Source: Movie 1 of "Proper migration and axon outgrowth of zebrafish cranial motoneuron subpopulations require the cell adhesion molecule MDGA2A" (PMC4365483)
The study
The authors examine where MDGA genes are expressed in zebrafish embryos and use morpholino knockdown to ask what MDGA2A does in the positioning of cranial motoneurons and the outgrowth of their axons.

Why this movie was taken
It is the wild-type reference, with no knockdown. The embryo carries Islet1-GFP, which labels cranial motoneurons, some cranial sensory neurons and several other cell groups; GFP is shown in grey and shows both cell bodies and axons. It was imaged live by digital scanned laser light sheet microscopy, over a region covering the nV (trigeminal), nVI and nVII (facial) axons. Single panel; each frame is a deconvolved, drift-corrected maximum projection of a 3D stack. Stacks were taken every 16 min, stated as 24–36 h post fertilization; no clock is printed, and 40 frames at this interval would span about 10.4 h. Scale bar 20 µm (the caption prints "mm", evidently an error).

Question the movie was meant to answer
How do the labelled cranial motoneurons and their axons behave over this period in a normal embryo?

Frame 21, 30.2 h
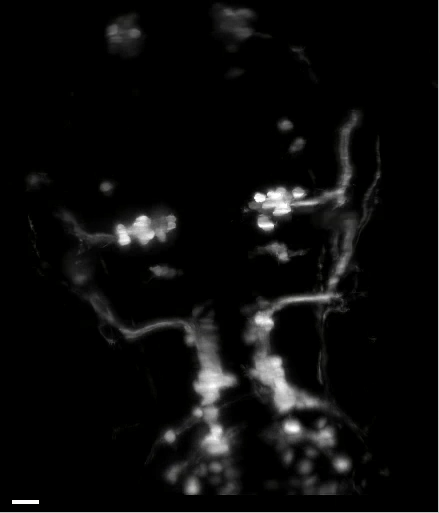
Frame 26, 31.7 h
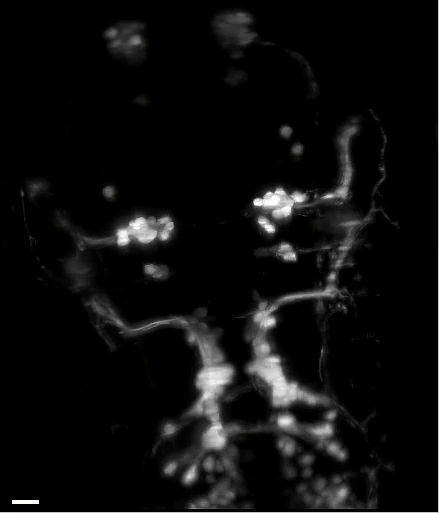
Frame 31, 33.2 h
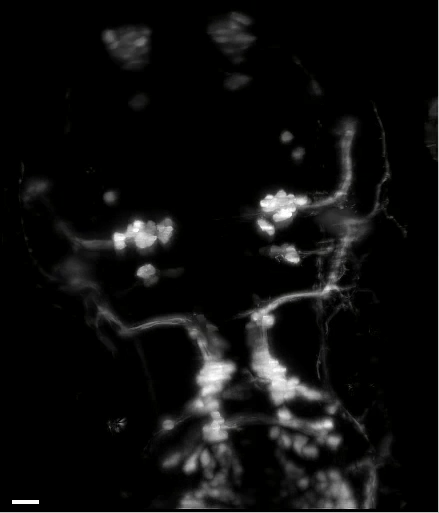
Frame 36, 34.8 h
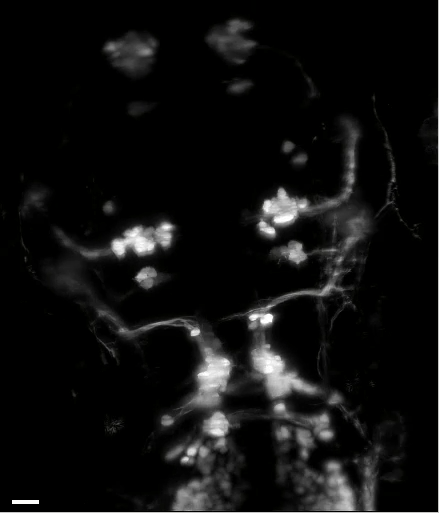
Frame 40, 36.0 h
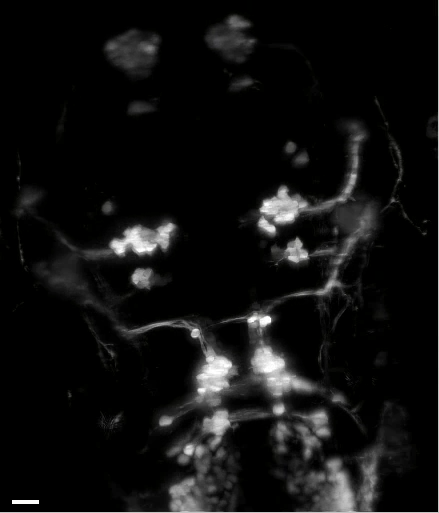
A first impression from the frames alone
A one-sided crossing fibre in line with the nVII root, passing the stationary bend cells. Frames: from about 31.4 h a fine process points medially from one bend, becomes several beaded strands, and approaches the other bend in projection by 36.0 h. It runs just rostral to the bright bend cells and looks continuous with the nVII root. No matching process leaves the opposite bend. Inference: because the free end is medial, it probably grows from this side toward the other. It could be a branch of an axon already in the root, a crossing dendrite, an inner-ear efferent, or a sensory fibre entering through the root. The notes considered efferent or dendrite; continuity with the root adds the branch and sensory options.

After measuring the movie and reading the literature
A nerve process crosses the fish hindbrain midline
In one normal zebrafish embryo, fine processes grew out from where one facial nerve leaves the hindbrain and, over about four hours, spanned the gap at the midline to meet the matching spot on the other side in the flattened image.

What cannot be tested comes first: this is one crossing in one embryo, without depth, single-cell label or ear tracing. No other movie gives an independent view. Movie 3's wild-type panel is this embryo, frame for frame, cropped near the midline.

Facial motoneurons are born beside the midline in rhombomere 4, send axons out there and move their cell bodies back to rhombomeres 6-7. A few bright Islet1-GFP cells are still at each exit bend in this movie. The first reader saw a fine fibre cross from one bend to the other, and the pixels confirm it.

A thin process appears from the right bend in frame 26, stalls or partly retracts until frame 33, then advances; by frames 38-40 it joins the left bend in projection. It covers about 41 px, roughly 30 um, in about four hours. Gap signal rises from 1 to 73 grey levels; a parallel control band is zero in 15 of 21 frames and at most 5.3. Tracking from both sides, the right tip lies inside the gap in 12 of 12 frames from 26 to 37, while the left tip stays near its column. Two strands are resolved in 4 of 15 frames; beading is not.

Evidence against strict one-sidedness: blunt protrusions left the opposite bend in frames 14-18 and shrank before onset, and a later left fibre on the same track would be hidden.

The parent cell is unknown. In frames 35-39 a strand seems to pass over a bend cell into the nerve root; in frame 40 it seems to lead to the cells themselves. Other labelled arcs cross further caudally. My preferred reading, at 40%, is a contralateral process of an inner-ear efferent or its facial-motor sibling, because such efferents can share rhombomere 4 and the facial root and cross the floor plate in other vertebrates. A crossing dendrite is the main rival at 25%; an axon branch, a hidden two-sided commissure and a sensory fibre are less likely.

The paper does not mention the fibre. I viewed all five main figures and the supplement; nerve panels crop the midline away. Fig. 5 stamps what looks like frame 1 as 28:30, so true stages may be about 4.5 h later (inference).

I found no zebrafish report of this outgrowth, but title-and-abstract searches are weak evidence. It is a lead, not a finding about wild-type embryos in general: stacks at depth, photoconversion and ear backfills in several embryos would decide it.

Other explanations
1. Crossing dendrite of the cells at the bend, about 25%. For: frame 40 strand leads to them; caudal labelled arcs also cross from frame 22. Against: a strand appears to merge with the root in frames 35-39.
2. Branch of a facial motor axon in the root, possibly transient, about 12%. For: continuity with the root; early stall and partial retraction in frames 26-33; paper notes transient branches, but at the peripheral turn. Against: brightens and persists to the end.
3. Two-sided commissure with the other half hidden or later, about 10%. For: joined from frame 38; left protrusions in frames 14-18. Against: left-start tip stays near the left column in frames 26-37.
4. Central sensory fibre entering through the root, about 5%. Against: no labelled sensory entry seen; not tested directly.
5. Overlay of different depths or artefact, about 3%. Against: sustained extension, dark control band.
6. Another labelled or unknown cell type, about 5%.

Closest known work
Nearest, PMC5401870 (opened, passages): inner-ear efferents share origin and root with facial motoneurons and reach the other side by migration across the floor plate or axon branches. Same: place, lineage, crossing. Differs: review, no zebrafish live outgrowth in passages read. Left as new: only a live view of a one-sided-onset process in one zebrafish embryo, of unknown cell type.
PMC6491807 (opened, passages): some efferents' leading process crosses and becomes axon. Differs: review, not this embryo or stage.
PMC10335940 (opened, passages): mouse r4 efferents migrate laterally or contralaterally.
PMC8255702 (opened, passages): zebrafish lateral-line efferents at 5 dpf. Differs: other nuclei, later; no crossing at the nVII exit in passages read.
PMC4061917 (opened, passages): almost no facial motoneurons in wild-type r4 at 48 h; Mauthner axons cross from r4.
PMC2857861, PMC8265374 (opened, passages): facial motoneuron migration and circuits; no such fibre in passages read.
PMC4798406 (not opened, search abstract only): filopodia of migrating facial neurons.

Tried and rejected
Movie 3 wild-type as an independent repeat: same embryo. Poor focus on the left as the reason for one-sidedness: left root is as sharp or sharper. Threshold tip tracking near the left end in a check is contaminated by the left column and gives full crossing in frames 37-39; ridge tracking replaced it. Ridge tracking before frame 26 reads the column edge, so it is not used for onset. First scale-bar reading failed, redone. An earlier draft overcounted zero control frames; it is 15 of 21, not 18. Ten searches found no zebrafish report; search covers titles and abstracts only, and older anatomy papers were not available.

